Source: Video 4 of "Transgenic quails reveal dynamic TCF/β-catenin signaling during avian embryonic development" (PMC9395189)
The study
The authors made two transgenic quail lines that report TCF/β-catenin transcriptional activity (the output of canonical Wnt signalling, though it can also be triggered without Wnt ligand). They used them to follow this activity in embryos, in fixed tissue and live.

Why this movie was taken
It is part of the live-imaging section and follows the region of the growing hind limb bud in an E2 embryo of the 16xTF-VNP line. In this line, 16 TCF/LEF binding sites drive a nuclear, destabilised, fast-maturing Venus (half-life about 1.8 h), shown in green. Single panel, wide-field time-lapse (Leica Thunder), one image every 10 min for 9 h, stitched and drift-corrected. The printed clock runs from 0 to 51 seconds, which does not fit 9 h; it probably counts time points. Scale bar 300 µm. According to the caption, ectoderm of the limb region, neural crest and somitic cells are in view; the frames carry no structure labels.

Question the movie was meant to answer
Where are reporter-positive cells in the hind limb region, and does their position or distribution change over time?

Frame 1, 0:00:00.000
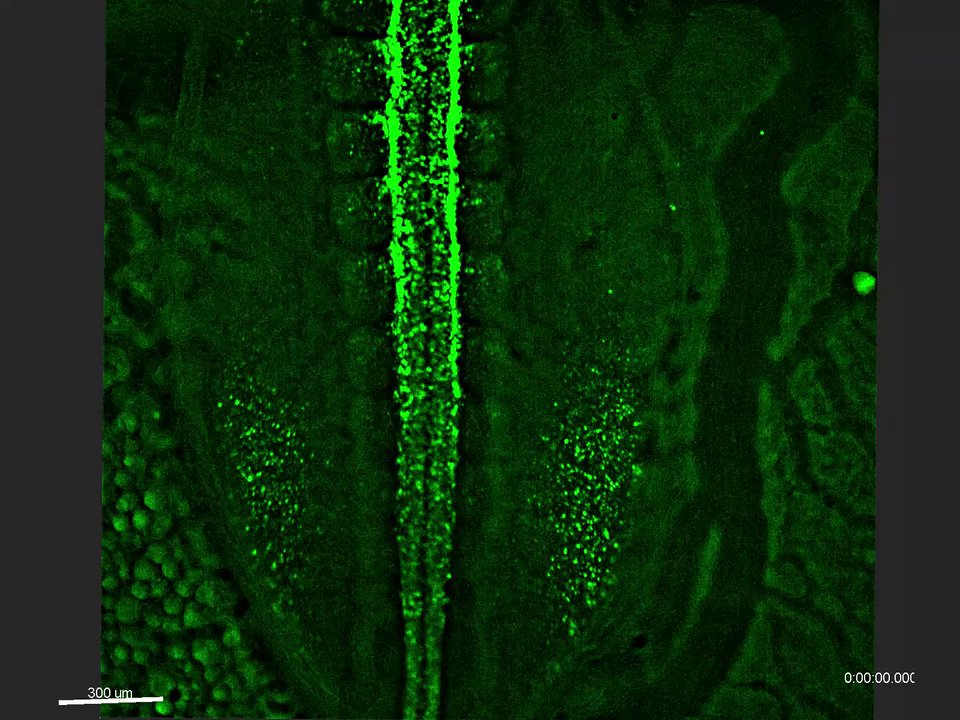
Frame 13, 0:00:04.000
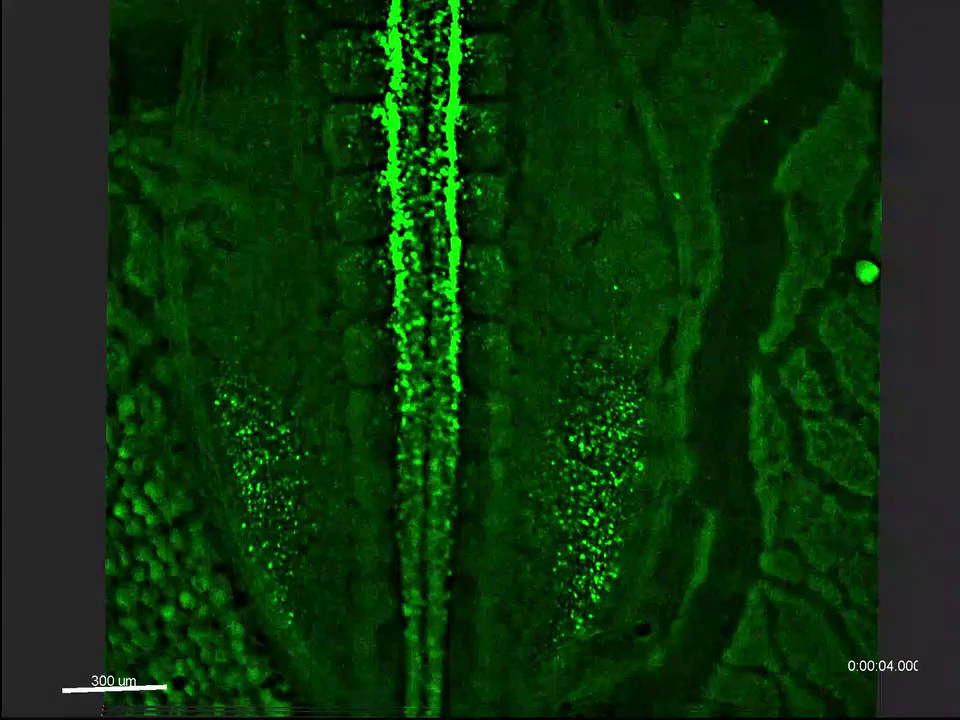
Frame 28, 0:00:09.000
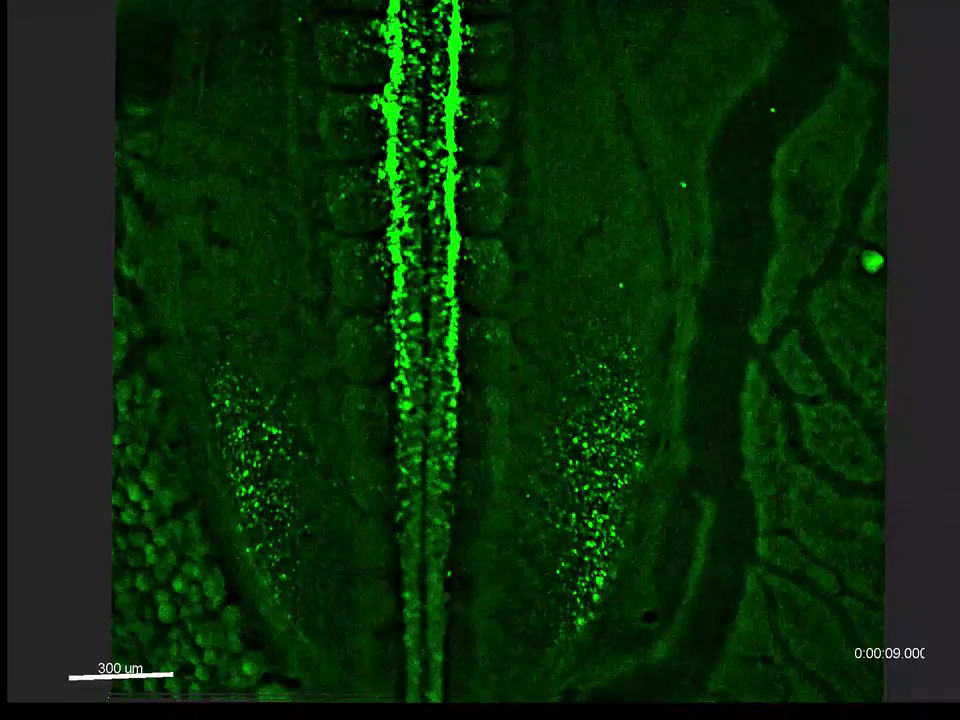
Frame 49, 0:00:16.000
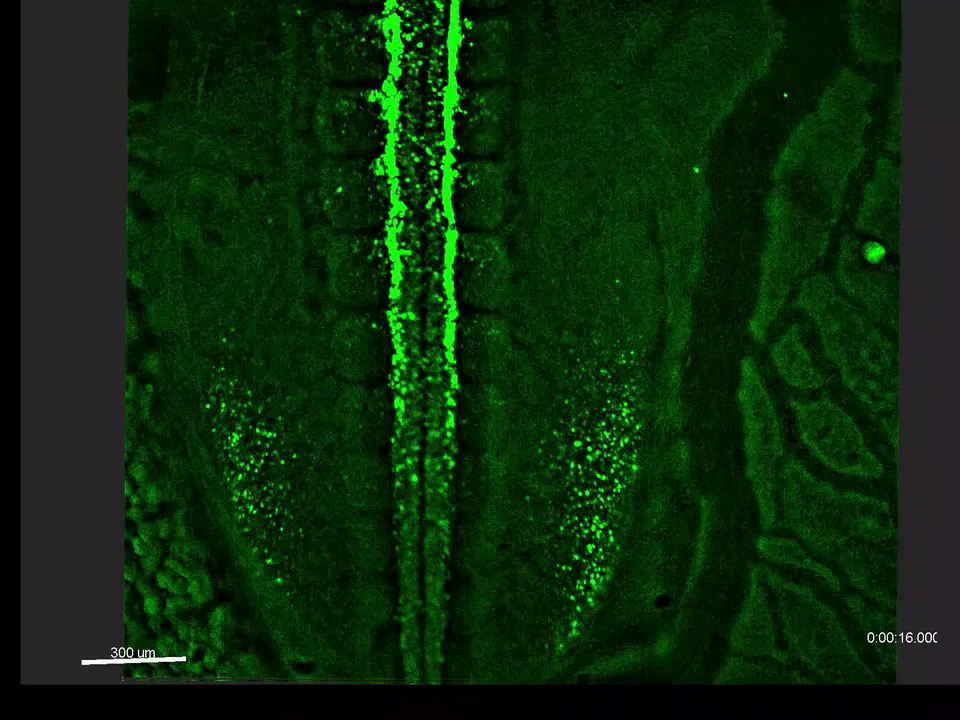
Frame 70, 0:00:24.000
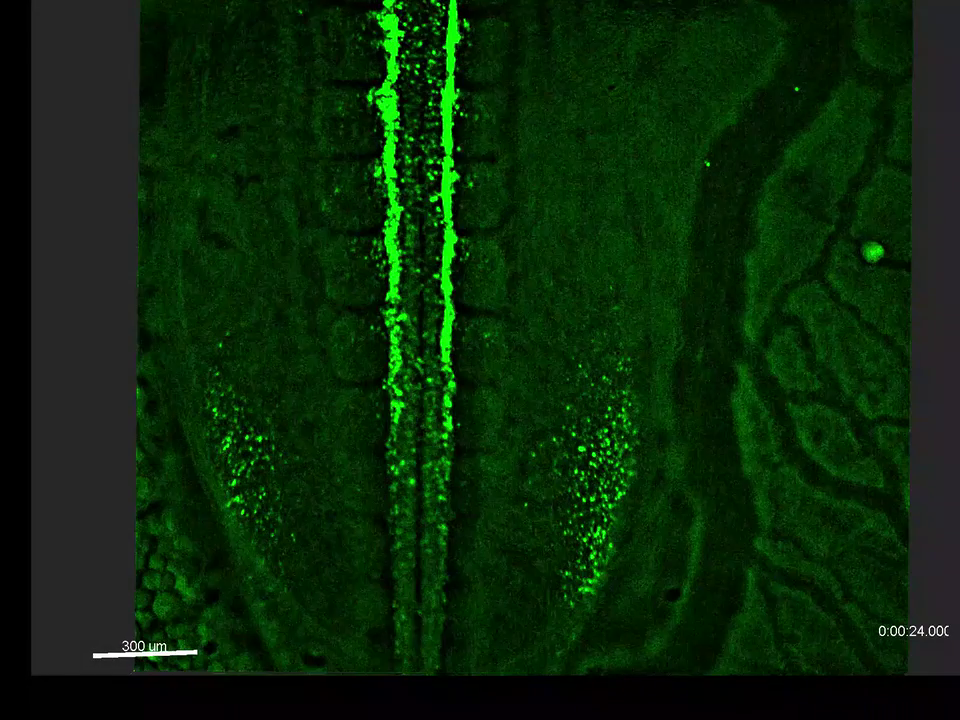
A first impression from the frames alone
Reporter-positive limb cells are carried to a nearly fixed lateral edge, turning a broad mosaic into a narrow band. Seen: both fields start as broad speckled areas. Their medial limit moves away from the midline while the outer limit barely moves on the denser side, and that field ends as a hazy band along the border. The two sides move in opposite directions, so registration cannot explain both. Known: Venus half-life is about 1.8 h, so nuclei still positive after hours must have kept transcribing. Inference: tissue transport into a fold could narrow a broad β-catenin/TCF domain toward a ridge-like band without silencing medial cells. Defocus at the curving edge is a serious alternative for the late loss of sharp nuclei.

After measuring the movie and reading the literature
Limb-skin signalling cells drift outward together
In one live quail embryo, 334 of 338 tracked Wnt-reporter-positive nuclei over the future hind limbs moved sideways, mostly keeping their neighbours, and then blurred or faded near the body edge; the paper already describes this gathering as migration toward the limb's apical ridge.

Three tests that the claim needs could not be run: following reporter-negative cells, seeing depth, and staining for a ridge marker. A fourth, whether medial cells keep their signal, came out against it.

The limb's signalling ridge, the AER, forms from a wider patch of ectoderm. Here reporter-positive nuclei lie scattered over that patch on both sides of one quail embryo. The first reader proposed that tissue transport narrows the patch without silencing medial cells.

The movement is real. Of tracks lasting at least 15 images, 129 of 129 left and 205 of 209 right moved outward, at about 16 and 12 µm/h. All 122 longer tracks did too, by a median of about 100 µm. Shuffled frames gave almost no long tracks. The sides move oppositely while the neural tube is nearly still laterally, so drift is not the cause.

The nuclei move together. Over three hours neighbouring paths are nearly parallel and 80-86% of nearest tracked neighbours remain neighbours. The same analysis recognised simulated independent movement; the data allow only about 0.15 px per image of it. This argues against independent crawling and sorting. It cannot tell passive carriage from collective migration at a common speed. Dim tissue texture moved outward in the limb field but less at one more medial position, so whole-layer transport is an inference.

Flow alone reproduces the retreat of the right medial limit (125 to 159 px predicted, 160 observed). On the left it overshoots (170 predicted, 153 observed). The edge is nearly fixed only on the rostral right.

Two results go against the story of gathering without silencing. Sharp nuclei fall from 226 to 39 and 170 to 26 without closer spacing, while spots widen at the edge: they are lost from sharp view. And 60 of 74 nuclei followed for six hours dimmed, with medial ones at about 0.45 of their start; total signal fell by more than half. Bleaching is not excluded. Given a half-life of 1.8 h, persistence still implies continued reporter production (inference).

The paper already states the main finding: scattered ectodermal cells migrate toward and coalesce into the AER. Fig. 5 supports ectoderm; later embryos show the positive ridge. Convergence in chick is credited to earlier lineage work by PMC3805551. No other movie tests it.

What is left is a measured qualification from one embryo: coherent displacement, not visible packing or independent sorting. A uniform nuclear marker imaged in 3D would decide the cause.

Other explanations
1. Collective active migration of positive cells relative to negative neighbours, about 20%. For: the authors' word 'migrated'; dim texture at x=540 moves less than positive signal. Against: that texture may be deeper mesoderm. Not excluded. Independently directed or sorting movement is less likely (about 7%): the control would have shown velocity differences above about 0.15-0.3 px/frame.
2. Medial cells switch off while edge cells switch on, about 8% as the main cause, but switching off is a likely contributor. For: medial-half long tracks dimmed to a median 0.46 (right) and 0.45 (left) of starting amplitude; some isolated medial nuclei visibly fade. New tracks start at about 0.1-0.2 per cell-hour, though linkage breaks add to births and ends. Against as main cause: 122 of 122 long tracks move outward.
3. Drift, rotation or registration, under 2%: the sides move oppositely; neural-tube lateral drift is 2.4 px; near-midline and rostral texture mostly moves 0-2 px/h laterally.
4. Defocus or foreshortening at the edge, about 80% as a contributor to haze, loss and narrowing; it cannot make interior nuclei travel about 100 µm.
5. Bleaching or display scaling as a contributor to dimming: open. Posterior neural-tube mean fell 71.5 to 64 and flank background did not fall, but saturated neural-tube area fell from 0.233 to 0.137.

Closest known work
PMC9395189 (source, opened) is nearest: same movie, same narrowing, same AER-progenitor reading. Left as new: only numbers (334 of 338 tracks outward, neighbours mostly retained, no rise in density of sharp nuclei, most long tracks dimming).
PMC3805551 (opened): states that Altabef et al. showed the AER forms by convergence of ectodermal cells at the presumptive dorsoventral boundary. Same process, no reporter tracking. Altabef 1997 and Michaud 1997 were not opened.
PMC4148220 (opened): mouse AER precursors, Fgf8-positive in ventral ectoderm, progressively compact at the tip; gene expression, no live tracks.
PMC2903596 (opened): essay, passive and directed cell behaviours in the limb are hard to separate without tracking.
PMC9346477 (opened): fin signalling, not close. PMC6338048 (opened): no match to the words searched. Lau 2015 known only through the source's citation.

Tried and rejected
Registration or rotation (opposite flow, nearly fixed midline). Chance linkage (shuffled frames leave 2 and 4 tracks against 116 and 194). A universally fixed edge. Rising density of sharp nuclei. Pure switching. Medial signal kept without loss. Neural tube as a biological control: weak, since crowded nuclei gave 24 tracks even from shuffled frames. Intensity-gradient edge finding at right middle rows locked onto nuclei. A first phase-correlation script failed on an argument. Ten literature searches found no live tracking of this mosaic beyond the source; weak evidence of absence.

